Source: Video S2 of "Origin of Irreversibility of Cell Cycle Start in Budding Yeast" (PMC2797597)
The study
The authors grow yeast in a microfluidic device, switch the medium to control expression of a G1 cyclin, and follow single cells by time-lapse microscopy to study how entry into the cell cycle (Start) depends on G1 cyclin.

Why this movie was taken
Cln1 cln2 cln3 cells lack the endogenous G1 cyclins and carry CLN2 under the MET3 promoter, which is on without methionine. They receive a 10-min pulse of medium lacking methionine. MET3pr-Venus reports MET3 promoter activity (cytoplasmic fluorescence); Cdc10-YFP marks the bud neck. Both appear yellow. Before the pulse, cells were grown with GAL1pr-CLN1 expressed, which makes them elongated. Left: phase contrast; right: fluorescence. Contours were coloured by the authors according to scored fate: green, released (budding after the pulse); red, blocked (no bud after it). Not all cells are outlined. Frames are 3 min apart; printed clock 450 to 585 min. The pulse start time is not stated, nor is the meaning of the bottom bar. White scale bar probably 5 µm (as in the related figure).

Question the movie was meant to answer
How do reporter signal and budding compare between individual cells given the same short CLN2 pulse?

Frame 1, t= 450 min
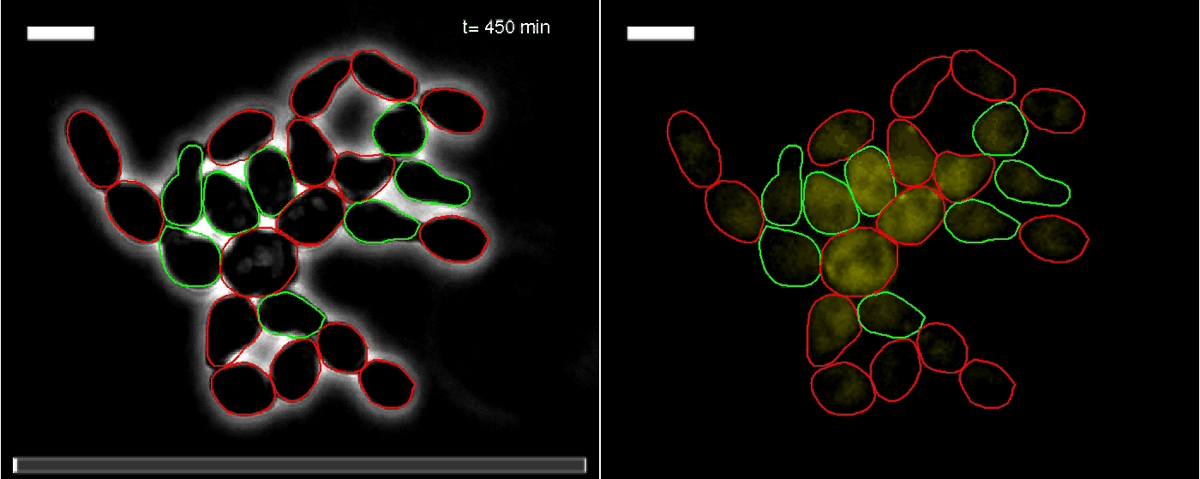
Budding yeast commit to division at Start, in G1, when G1 cyclins (Cln1–3) activate the kinase Cdc28. Cln–Cdc28 is known to inactivate the repressor Whi5, freeing SBF and MBF to transcribe the G1/S genes, and it also drives septin assembly and budding. Normally CLN1 and CLN2 are among those genes and feed back to make Start abrupt. These cells lack that loop and Cln3, so Start depends on CLN2 made from the MET3 promoter. A 10-min pulse therefore asks whether a brief, similar input is enough for each cell, with Venus reporting promoter activity rather than Cln2 protein itself.

The outlined cells look mostly unbudded, and no distinct Cdc10 ring stands out at a neck, consistent with G1 arrest for want of cyclin. Their elongated or tapered bodies are probably the legacy of earlier CLN1 expression; the narrow projection on one cell later scored as released could be such a shape or a growing bud. Venus is already uneven. It is strongest in a central released cell, then in the blocked cell touching it and in the large central blocked cell, and faint in many peripheral cells. With the pulse time unknown, this may be promoter leak, carried-over protein, autofluorescence or greater cell thickness. It sorts poorly by fate: bright cells include both fates, and several dim cells will bud. Size does not sort them either, since the two fates overlap and the largest cell will be blocked.

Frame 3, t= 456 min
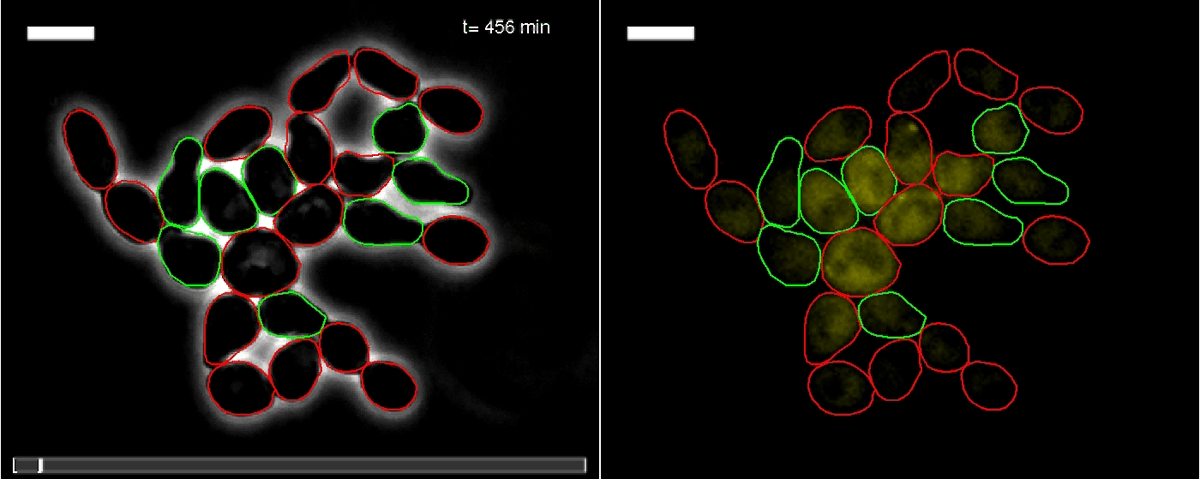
The cells remain in G1 over these six minutes: no new bud emerges and no Cdc10 ring appears at a neck. The narrow projection on the released cell does not clearly lengthen, which slightly favours an inherited shape over a growing bud, though six minutes is short. The outlined edges shift a little, but not enough to show growth.

Venus keeps the same cell-to-cell pattern, strongest in a central released cell and the blocked cells around it. A slight rise at 453 min affects nearly all cells and is gone by 456 min, so it is probably an imaging fluctuation rather than promoter induction. A small bright spot persists near the edge of one blocked cell above the centre; it could be leftover septin or autofluorescence.

This stillness does not rule out a pulse already under way. New Venus must be transcribed, translated and matured before it shines, and Cln2 must act through Cdc28 before a bud appears.

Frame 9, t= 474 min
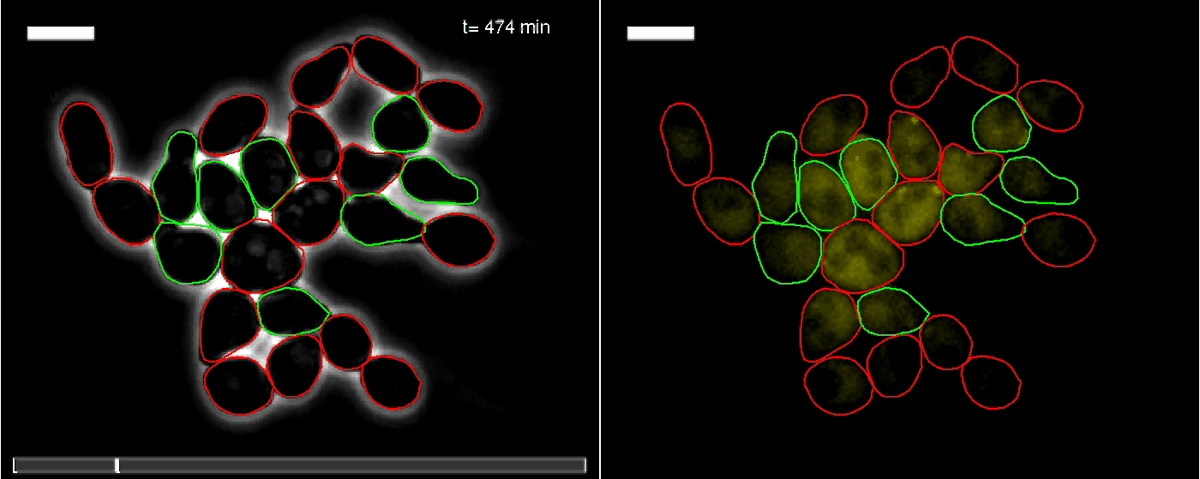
The cells keep growing in G1, and the first of them begin to build septin sites. Over these 18 minutes the outlined cells gain about 15% in projected area whichever fate they will have, yet no clear bud forms. Biosynthesis is known to continue when Start is blocked, so lack of Cln–Cdc28 activity stops commitment rather than growth. The tapered cells keep much the same shape in phase contrast, so their points are inherited rather than newly growing.

By 474 min a small Cdc10 spot appears at the cortex of the upper-right released cell, and a faint cap appears over the outer pole of the bright central released cell. Both are local and neither is yet a ring, but they suggest that Cln2–Cdc28 has already begun to polarize these two cells, probably through Cdc42, which recruits septins.

Paler, rounded compartments inside the larger cells, probably vacuoles, change shape and position, as live vacuoles do. Venus shows no sustained colony-wide rise and the central cells remain brightest, so the promoter's response is not yet readable. Septin can respond first because Cln2 acts without waiting for a fluorophore to mature. The blocked cell's small spot persists without becoming a ring, which argues against new septin assembly there.

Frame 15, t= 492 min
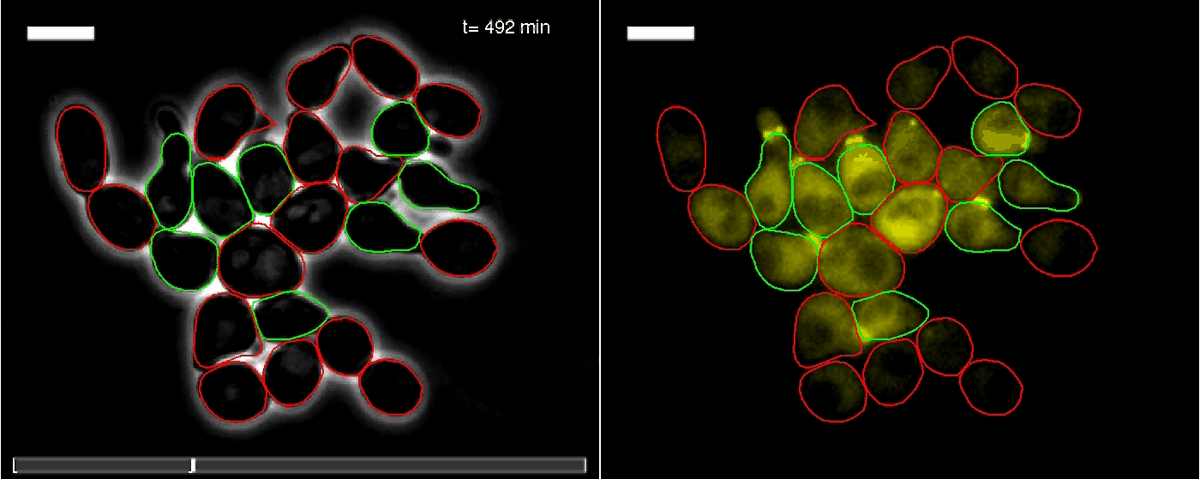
The pulse has now taken effect: the cells later scored as released pass Start and build septin sites. Cdc10 gathers one cell after another. It strengthens by 477–480 min in the long-necked cell, the upper-right cell, the bright central one and two tapered cells, and reaches the right-hand tapered cell last, at about 486–489 min. By 492 min all eight have a local patch or paired spots, as expected for a septin ring seen edge-on. Cln2–Cdc28 is probably activating Cdc42, which recruits septins and directs growth there. Three cells already push buds beyond their Cdc10: the upper-right cell, the bright central one and, furthest, the long-necked cell at its tip, so its projection was inherited mother shape rather than the bud itself. Two other tapered cells place Cdc10 away from their points, so taper does not predict the site.

Venus starts rising between 474 and 483 min in every released cell, and between 477 and 498 min or not at all in the blocked ones. In similar cells Venus appears about 17 min after methionine is removed (PMC2194624), so the medium probably switched near 460 min. Induction is generally stronger in the released cells, yet one blocked cell beside the large central one is now the brightest of all and forms no septin site, while dimmer cells do. Promoter output alone therefore does not set the outcome; Cln2 level or Whi5 might differ. Many peripheral blocked cells remain dim.

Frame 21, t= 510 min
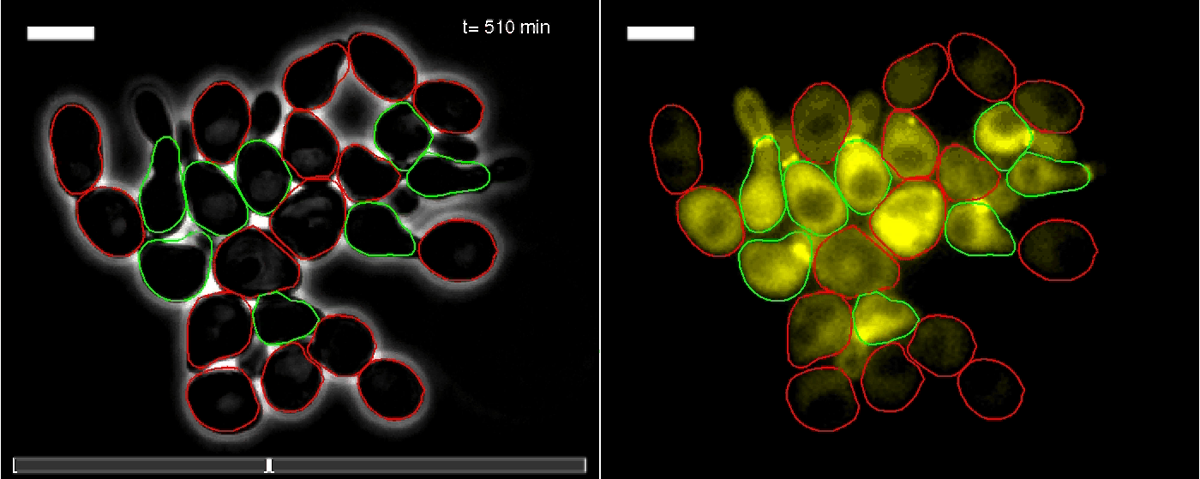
The released cells turn their septin sites into growing buds, so a short cyclin input has started growth that carries on. The bud on the long-necked cell elongates steadily beyond its Cdc10 band, and the other released cells extend Venus-containing buds beside or beyond theirs, though a few buds are small or partly hidden by neighbours. Growth has been redirected rather than simply increased: the released mothers barely gain area, about 2%, while the blocked cells gain about 14% in their own bodies. Cdc10 stays at the neck as the bud grows, where septins are known to act as a scaffold and diffusion barrier, while actin-guided secretion probably feeds the bud. These buds lie outside the drawn outlines.

Venus keeps rising in the released cells and some blocked ones, sparing round compartments that are probably vacuoles. The promoter shuts off within 10 min of methionine return and Venus matures with a half-time near 18 min (PMC2194624), so a rise outlasting the pulse probably reflects maturation and remaining mRNA. Reporter and fate now line up better than before the pulse: typical released cells are three to four times brighter than typical blocked ones. The brightest cell, however, is still a blocked one without a bud, and two other bright blocked cells overlap the released range. The large central blocked cell, bright at first, barely gains, so initial brightness was a poor guide to induction. Dim peripheral cells stay unbudded, probably because they responded weakly.

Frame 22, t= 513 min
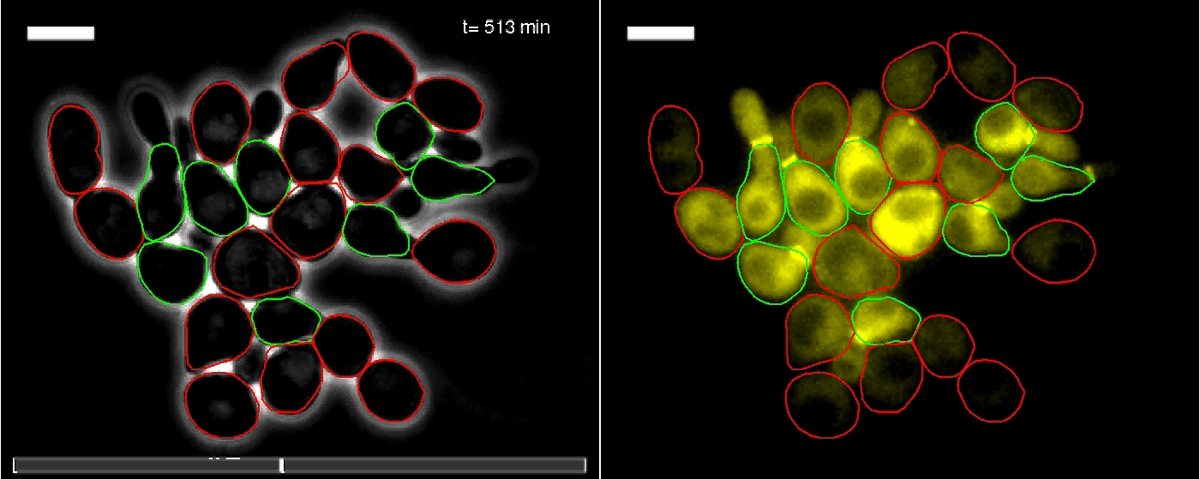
The released cells continue from Start into bud growth, with little change in three minutes. In the released cell below the long-necked one, a Venus-filled bud now stands clear of the outline beyond its Cdc10 patch, wedged into the gap between its neighbours. This is not a new bud: a body already lay in that gap in phase contrast at 510 min and some Venus reached beyond the patch, but the outline then ran around the patch and hid it. That cell committed with the others and only its crowded position made it look late. A sharper focal plane probably helps too, since the Cdc10 bands and a round, Venus-poor compartment in the long-necked cell also become crisper.

Cdc10 stays as a compact band at the necks, with Venus continuous on both sides, as expected while mother and bud still share cytoplasm. Venus levels barely change. The brightest blocked cell still shows no bud or Cdc10 ring, and the small spot in the blocked cell above it remains a dot. High promoter output still has not made up for whatever keeps that brightest cell from passing Start.

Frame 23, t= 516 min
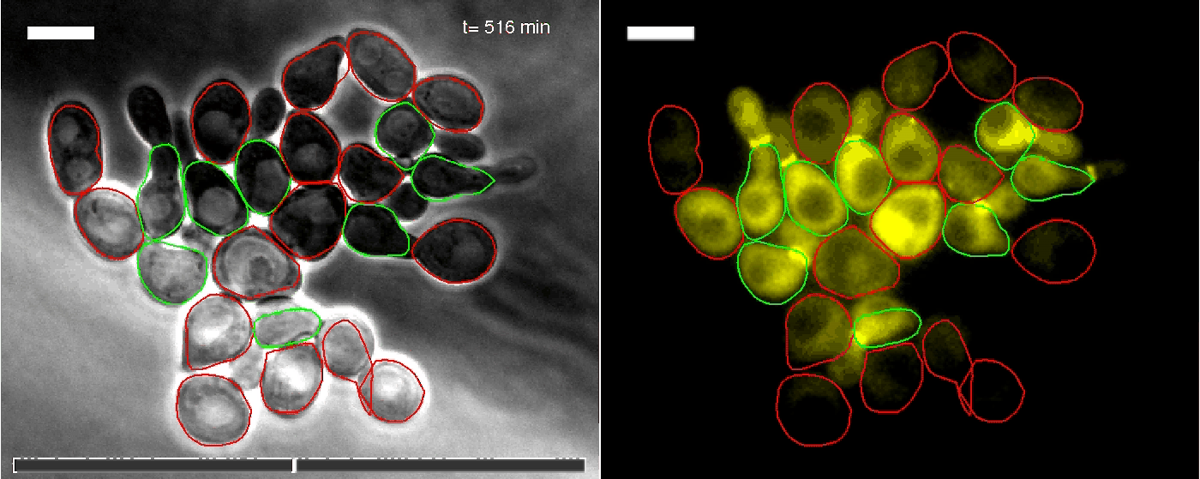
The cells continue as they were, with released cells carrying buds and blocked cells still unbudded, and Venus barely changes in three minutes. Cdc10 stays at the necks of the budded cells, and the brightest blocked cell still has no septin ring.

The abrupt paling of the lower cells in phase contrast is not a change in their physiology: the empty medium around them brightens too, while their fluorescence is nearly unchanged, so the cause is illumination or chamber optics. The pinched outlines of a few lower cells are probably segmentation errors from this contrast change rather than shrinkage.

The altered contrast does expose the cell interiors. Large round compartments stand out in several released and blocked cells, and the clearest coincide with Venus-poor areas. This strengthens the earlier reading that they are vacuoles excluding cytoplasmic Venus. Both fates have them, so a large vacuole alone does not mark a blocked cell.

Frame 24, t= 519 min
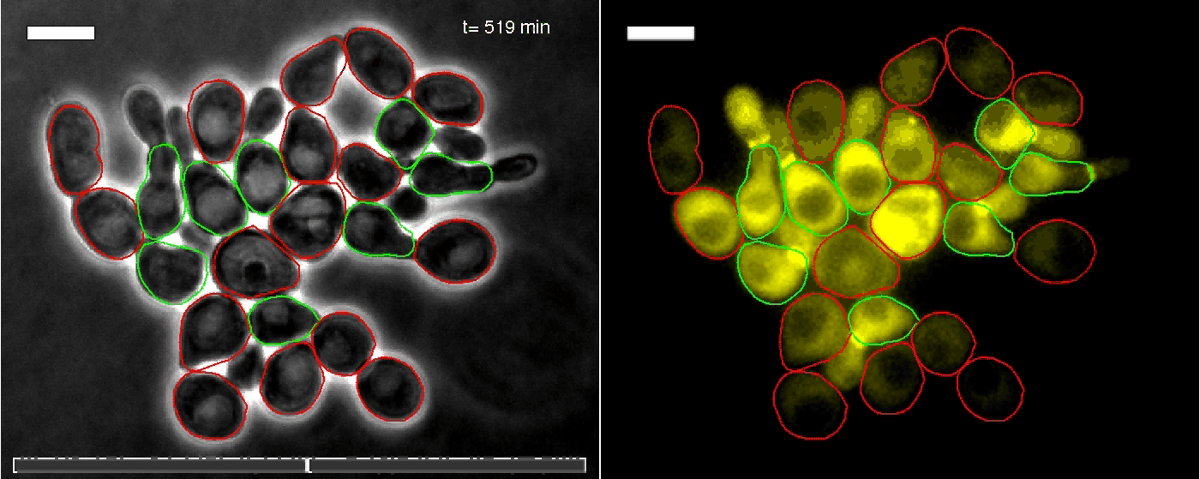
The released cells still carry their buds, but the first may now be leaving its budded cycle. The bright central released cell loses the Cdc10 bar at its neck between 516 and 519 min, about 45 min after septin first gathered there, whereas bands remain at the other necks, including a sharp one on the long-necked cell. Septin collars are known to split and lose much of their signal at cytokinesis (PMC11433133), so this cell may be dividing, though one frame cannot exclude a focus change. Blocked cells remain unbudded and no new septin site appears.

The lower cells regain their dark phase contrast and full, rounded outlines, which confirms that their paling and pinching at 516 min came from optics and segmentation, not from shrinkage or lysis. A slight brightening of every cell, even non-responders, is optical too, since the phase background is also still raised. The dark body beside the lowest released cell is that cell's bud, visible there since about 498 min.

Paler compartments still match Venus-poor areas in several cells, supporting their reading as vacuoles. In the large central blocked cell, a dark body sits inside a pale crescent that has been present since about 501 min. The dark body contains Venus while the crescent excludes it, so it is probably cytoplasm, perhaps with the nucleus, enfolded by a curved vacuole. The brightest blocked cell still lacks a bud or ring.

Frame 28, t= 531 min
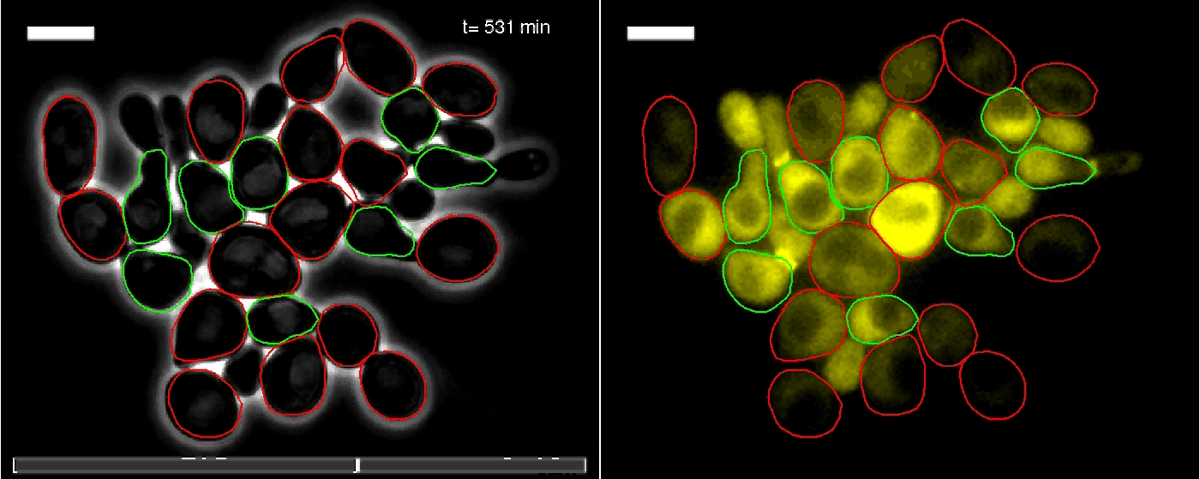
The released cells are now probably dividing in turn. After the bright central cell, Cdc10 disappears from the long-necked cell's neck at 522 min, from the lowest cell's at 525 min, and from the lower-right tapered and upper-right cells' by about 528 min. These losses come roughly 45–54 min after septin gathered in each cell and do not reverse, which favours septin splitting and disassembly around cytokinesis over a focus change. The narrow bud beside the long-necked cell's bud keeps a clear band at its base while it lengthens and thickens. The bud wedged against the large central cell fills more of its gap, and the right-hand tapered cell also keeps its band. No bud visibly separates. Some blocked cells enlarge, so their block still spares growth.

The brightening of all cells ends by 531 min together with the raised phase background, so it was optical. Compared with 516 min, most measured released mothers are dimmer by roughly 10–30%, while many blocked cells hold or gain. Sharing Venus with growing buds probably explains the difference, though the right-hand tapered cell, whose bud is still small, brightens. Continued maturation may supply the gains in unbudded cells.

In the large central blocked cell, the enfolded dark body is lost by 525 min and its pale interior becomes several patches, probably vacuole remodelling.

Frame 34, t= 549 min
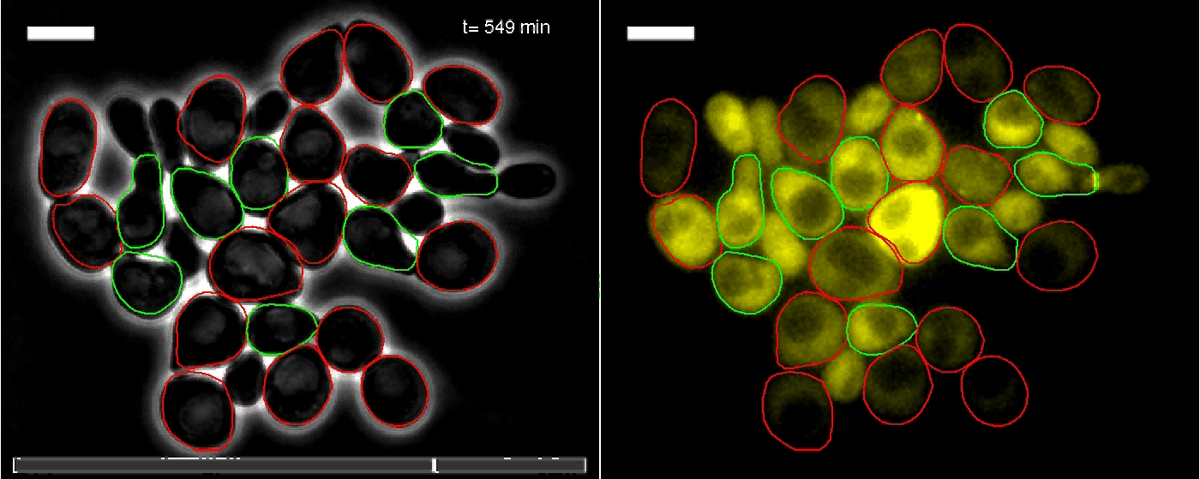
Two more released cells now reach the end of their budded cycle. Cdc10 at the base of the narrow bud, and at the neck between the lower-left released cell and its wedged bud, is visible at 531 and 534 min, gone by 537 min, and stays absent. Septin began to gather in both at about 483–486 min, so they held their rings for roughly 50 min, much as the five cells that lost Cdc10 earlier. In the companion Video S1 of this study, Cdc10 leaves a neck at about the time Whi5 returns to the nuclei of mother and daughter, which supports reading the loss as exit from mitosis. No bud visibly detaches yet. The right-hand tapered cell is now the only released one with a sharp Cdc10 band; its bud has thickened, so it is probably at an earlier stage.

The outlined blocked cells still make no bud. The brightest one stays intense and shows rounded Venus-poor areas, and vacuoles in other cells of both fates also change shape, so blocked cells remain active. Venus elsewhere mostly holds, with no second rise that would suggest renewed promoter activity.

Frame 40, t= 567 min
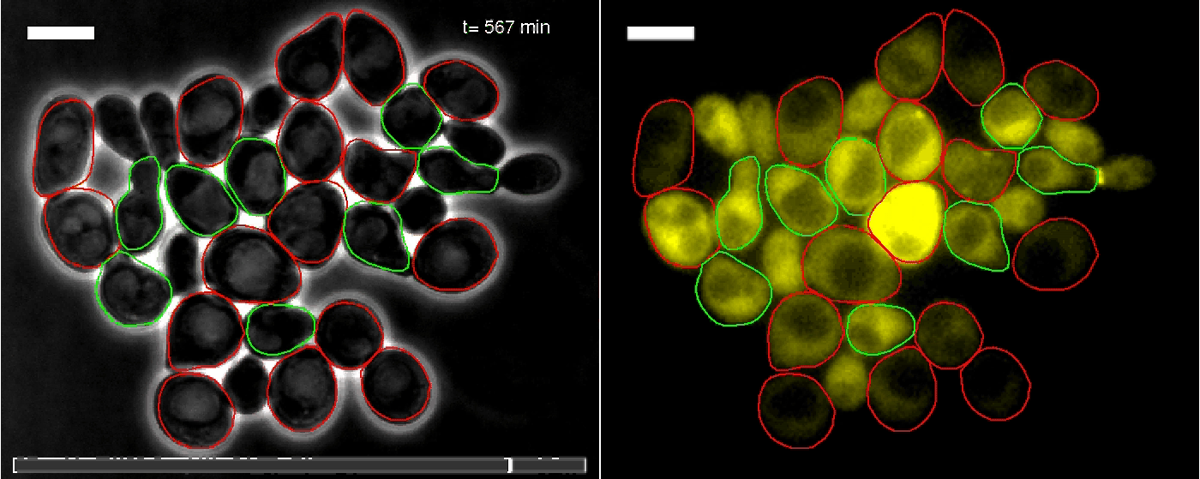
The lower-left released cell now appears to part from its daughter. From about 564 min it shifts outward, and by 567 min medium surrounds the dark body that had been wedged beside it. This supports the division suggested by Cdc10 loss at 537 min: daughter cells are known to separate after cytokinesis by digesting the septum. Growth pushing cells apart could contribute, and the contact itself was never clearly resolved.

The right-hand tapered cell remains joined to its bud across a sharp Cdc10 band, so released cells still differ in cycle progress. No new ring or bud appears in the seven cells that lost theirs, 30 to nearly 50 minutes on; with the MET3 promoter probably off again, they may have returned to a cyclin-starved G1.

Blocked cells also stay unbudded, including the brightest, whose Venus persists. They gain about 9% in area over these 18 minutes, and the left-hand blocked cell rearranges its probable vacuoles into several lobes, so its arrest remains an active one.

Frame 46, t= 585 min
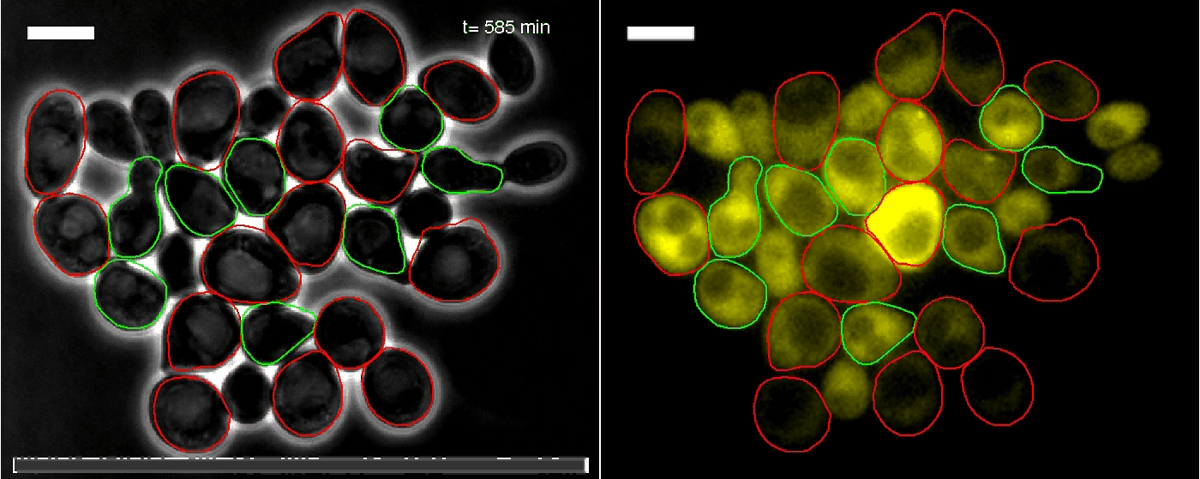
The released cells are completing the single cycle that the pulse started. The right-hand tapered cell loses its sharp Cdc10 band between 567 and 570 min and does not regain it, probably because the septin ring disassembles around cytokinesis. That is about 50 min after the first neck lost its Cdc10, although septin gathered in this cell only about a quarter of an hour after the first. It held septin for roughly 80 min where the others took 45–54 min, so most of its delay arose after Start. Its bud stays alongside, so the cells may still be attached by the septum.

The unoutlined cell just above, probably the upper-right released cell's daughter, turns outward from 579 min. By 585 min it lies in different places in the phase and fluorescence images, so it moved between exposures and is free of its mother.

No second bud or ring appears, consistent with renewed cyclin starvation. The outlined blocked cells end unbudded, including the brightest, so reporter level alone does not predict Start. The jagged edge on the far-right blocked cell is probably a segmentation error.

